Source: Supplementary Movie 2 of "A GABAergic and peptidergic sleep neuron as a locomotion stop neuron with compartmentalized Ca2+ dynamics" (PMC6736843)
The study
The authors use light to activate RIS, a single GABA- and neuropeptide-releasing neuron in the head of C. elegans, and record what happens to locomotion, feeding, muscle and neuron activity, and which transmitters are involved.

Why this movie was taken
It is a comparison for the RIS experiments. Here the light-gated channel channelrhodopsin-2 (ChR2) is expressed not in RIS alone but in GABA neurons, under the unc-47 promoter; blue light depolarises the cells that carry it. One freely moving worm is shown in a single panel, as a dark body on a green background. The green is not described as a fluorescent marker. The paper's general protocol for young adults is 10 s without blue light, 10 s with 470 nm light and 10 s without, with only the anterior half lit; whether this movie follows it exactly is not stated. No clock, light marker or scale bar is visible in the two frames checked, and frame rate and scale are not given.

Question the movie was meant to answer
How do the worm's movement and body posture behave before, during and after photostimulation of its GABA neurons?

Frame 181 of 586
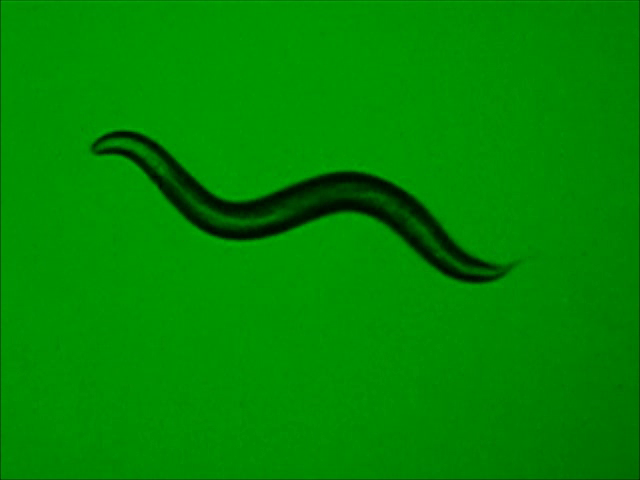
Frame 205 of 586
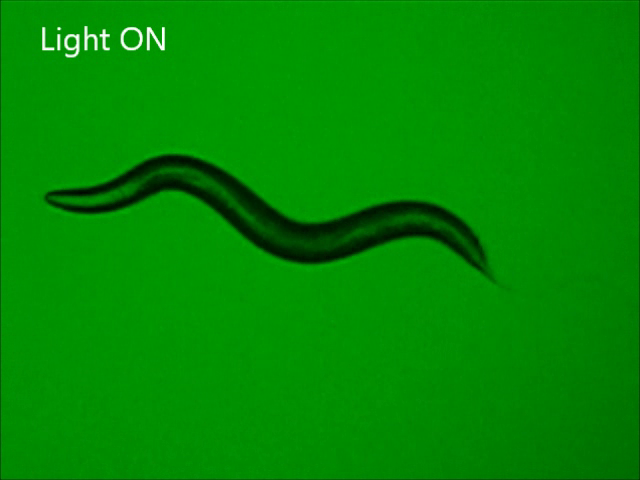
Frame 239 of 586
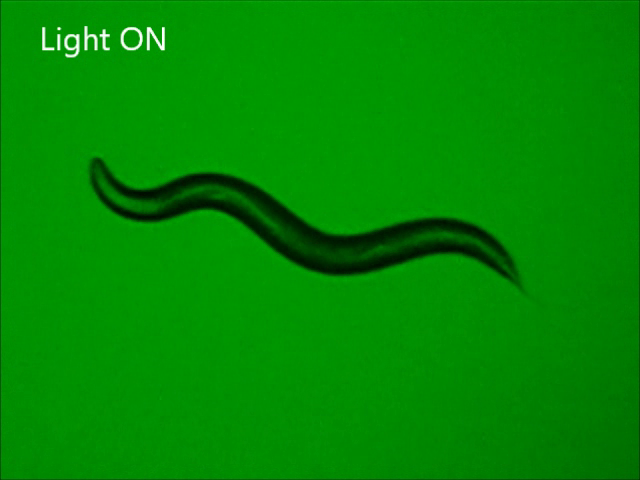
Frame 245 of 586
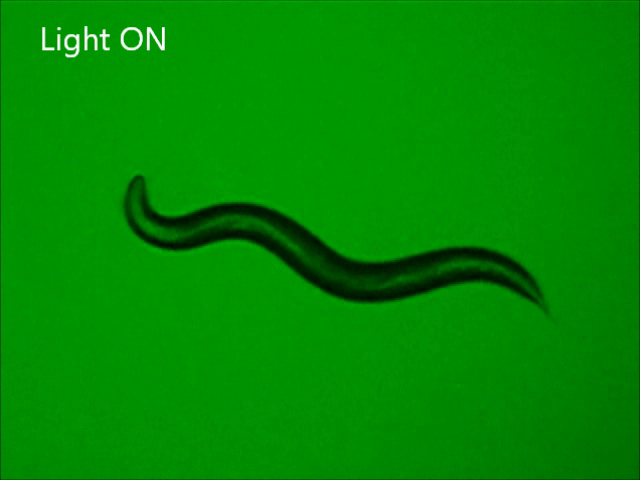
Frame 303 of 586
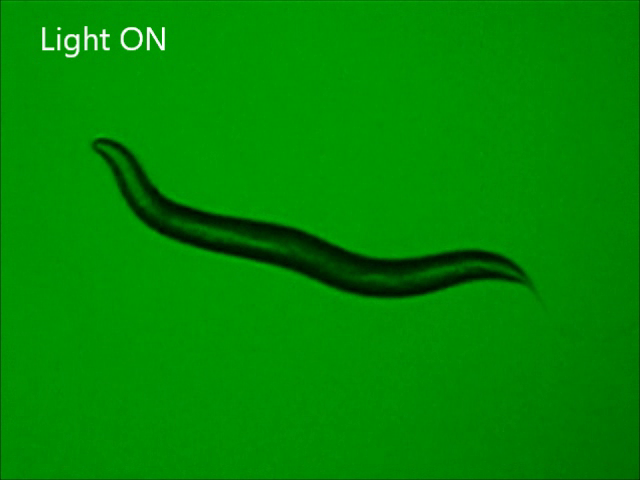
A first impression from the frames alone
The stop has two stages: lengthening and wave arrest at once, loss of bends much later. Seen: the wave halts within about five frames of the label and the body lengthens by about 4%, yet anterior, midbody and posterior bends remain almost unchanged to about 245. They then fade largely in place, the anterior bend first, by 303, with no further lengthening. If muscle relaxation alone set posture, bends should relax on the same time course as length. Inference: the first stage may be a command or pattern-level stop, possibly with RIS contributing since unc-47 should drive ChR2 there too, and the second a slow mechanical or muscular loss of posture. Substrate friction holding a slack body, or pulling by the moving head, would also give a delay.

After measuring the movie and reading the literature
GABA-driven stop comes first, slow straightening after
In one filmed worm, switching on the GABA neurons stopped the body wave and lengthened the body within about a fifth of a second, while the bends it was holding shrank only over the next three to four seconds; the cause of the delay was not tested, though a slack body straightening slowly against the surface would explain most of it.

The tests that would decide the cause (muscle calcium, liquid, restricted channelrhodopsin, more animals) cannot be run on these movies. What follows is one animal, one light pulse.

A worm carrying channelrhodopsin in its GABA neurons crawls forward until the light label appears at frame 196. I traced its midline in every frame and plotted curvature along the body.

The fast half of the finding is sound. The travelling wave, at about 0.95-1.3 % of body length per frame, slows to 0.4 by 199-201 and is still by 202-204. Over the same frames the body lengthens, reaching +4.1 % at 205-212; trimmed lengths at two thresholds agree. At that moment all three body bends are essentially intact: 62, 58 and 67 degrees. Lengthening precedes straightening in 3 of 3 bends.

The slow half is overstated. The hold is near-flat only to about 220-230. By 245 the anterior and posterior bends have lost about a quarter and the middle one an eighth; by 303 the anterior bend keeps 20 %, the middle still 57 %. The bends creep tailwards, and length falls back from its peak. Only 1 of 3 bends, the anterior, clearly holds and then falls; the midbody bend is almost as well described by one slow decline.

The RIS movie differs in degree. Mean body curvature there falls by about a quarter, then stays level until the light ends; here it falls by about half, 4.55 at 202 to 2.19 at 304. That is one animal against one, at different resolution, though Fig. 1c also shows RIS bends held.

The proposed split, command stop first and muscle later, is not established. Immediate lengthening suggests muscle relaxes in the first phase, although RIS also lengthens worms somewhat. RIS stops worms over 1-2 s, slower than the roughly 0.2 s here (assuming a 10 s light period). A simpler, inferred account is that GABA slackens muscle on both sides and the elastic body straightens slowly because the surface resists it. Published work shows elastic straightening after bilateral muscle inhibition, slower in more viscous media. The moving head probably helps erase the anterior bend. The short hold and the creep count against a purely passive body and leave residual tone possible.

The source paper reports the transient stop and cites the 4 % elongation but, in what I read, gives no bend timing for GABA stimulation. The decline of elongation during light is already in print. I found no published measurement of the lag, but the 2008 and 2012 papers most likely to hold it were not opened. This is a mostly expected detail of a known effect.

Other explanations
1. Command- or pattern-level stop first (possibly RIS, since unc-47 should include it), then slow muscle loss: about 15 %. For: in Movie 1 RIS alone stops the wave and mostly holds the bends (Fig. 1c). Against: arrest here takes about 6 frames (0.2 s), whereas RIS speed loss has tau 1.67 s on average and 1-2 s in individuals, and Movie 1's pattern drifts on for about 50 frames after light onset. The immediate 4 % lengthening suggests muscle already relaxes in the first phase; but RIS itself lengthens worms about 2.5 %, so this is not decisive.
2. Residual tone: cholinergic drive or bistable motor neurons hold bends under partial GABA inhibition, about 15 %. For: the hold and the tailward creep. Against: nothing direct either way; the precedent I recalled (Wen et al. 2012) could not be opened.
3. Head pull or slow wave resumption as sole cause: about 10 %, likely a contributor. For: anterior bend lost first; creep. Against: mid and posterior bends shrink too, far from the head.
4. Artefact: about 5 %. Against: length steps survive two thresholds and trimming; paired frames cost 1-2 frames; stage recentring does not change shape. Open: the label is an annotation, so latency is relative to it; if only the front half was lit (general protocol), which bend went first could reflect the light. This movie shows no light map.

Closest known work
Nearest opened: PMC9315411 WormRuler: unc-47::ChR2(H134R) lengthens worms about 4 % and, unlike ChrimsonSA, length declines during the stimulus. Same: the peak-then-decline seen here. Left as new: when bends are lost relative to lengthening, in one animal.
PMC6736843 (source, opened): same stop, cited 4 % lengthening, resumption; no bend timing for GABA::ChR2.
PMC8560089 (opened): bilateral muscle inhibition straightens the body elastically in about 0.3 s, relaxation time scaling with viscosity. Differs in effector (NpHR in muscle), medium and body region.
PMC3397962 (opened): NpHR/Arch/Mac in muscle lengthens worms to about 104 %; no bend time course in the passages read.
PMC3463556 (opened): GABA-neuron ChR2 gives about 4 % relaxation; length only.
PMC6173582 (opened): AS motor neuron hyperpolarisation stops locomotion and blocks the wave, with posture kymographs; different neurons, ventral contraction.
PMC7986531, PMC5780042, PMC3357435, PMC4277086 (opened): related silencing and crawling mechanics; no length-versus-bend lag found in the passages read.
Not opened: Liewald et al. 2008 (ref. 40), which may hold the original length trace; Wen et al. 2012 (PMC3508473 not in the open collection).

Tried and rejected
Tail-tip or threshold artefact in length: rejected by trimmed lengths at two thresholds. Sharp two-stage switch in every bend: not supported, only 1 of 3 bends clearly prefers a delayed fit. Bends fading strictly in place: rejected, slow tailward creep. Length plateau after 205: rejected. My own first statement that Movie 1 bends hold 'without fading': withdrawn; mean body curvature there fell from about 4.0 (515-555) to 3.0 (675) before levelling at 3.0-3.1 to 795, within a pre-light range of 3.5-4.9. Lab-frame sliding: not measured, background only inspected by eye. Movie 1 is coarse (worm about 100 px), its posterior trace noisy, and the head is at the bottom of a check's kymograph because my initial head guess was wrong; its length is not used.

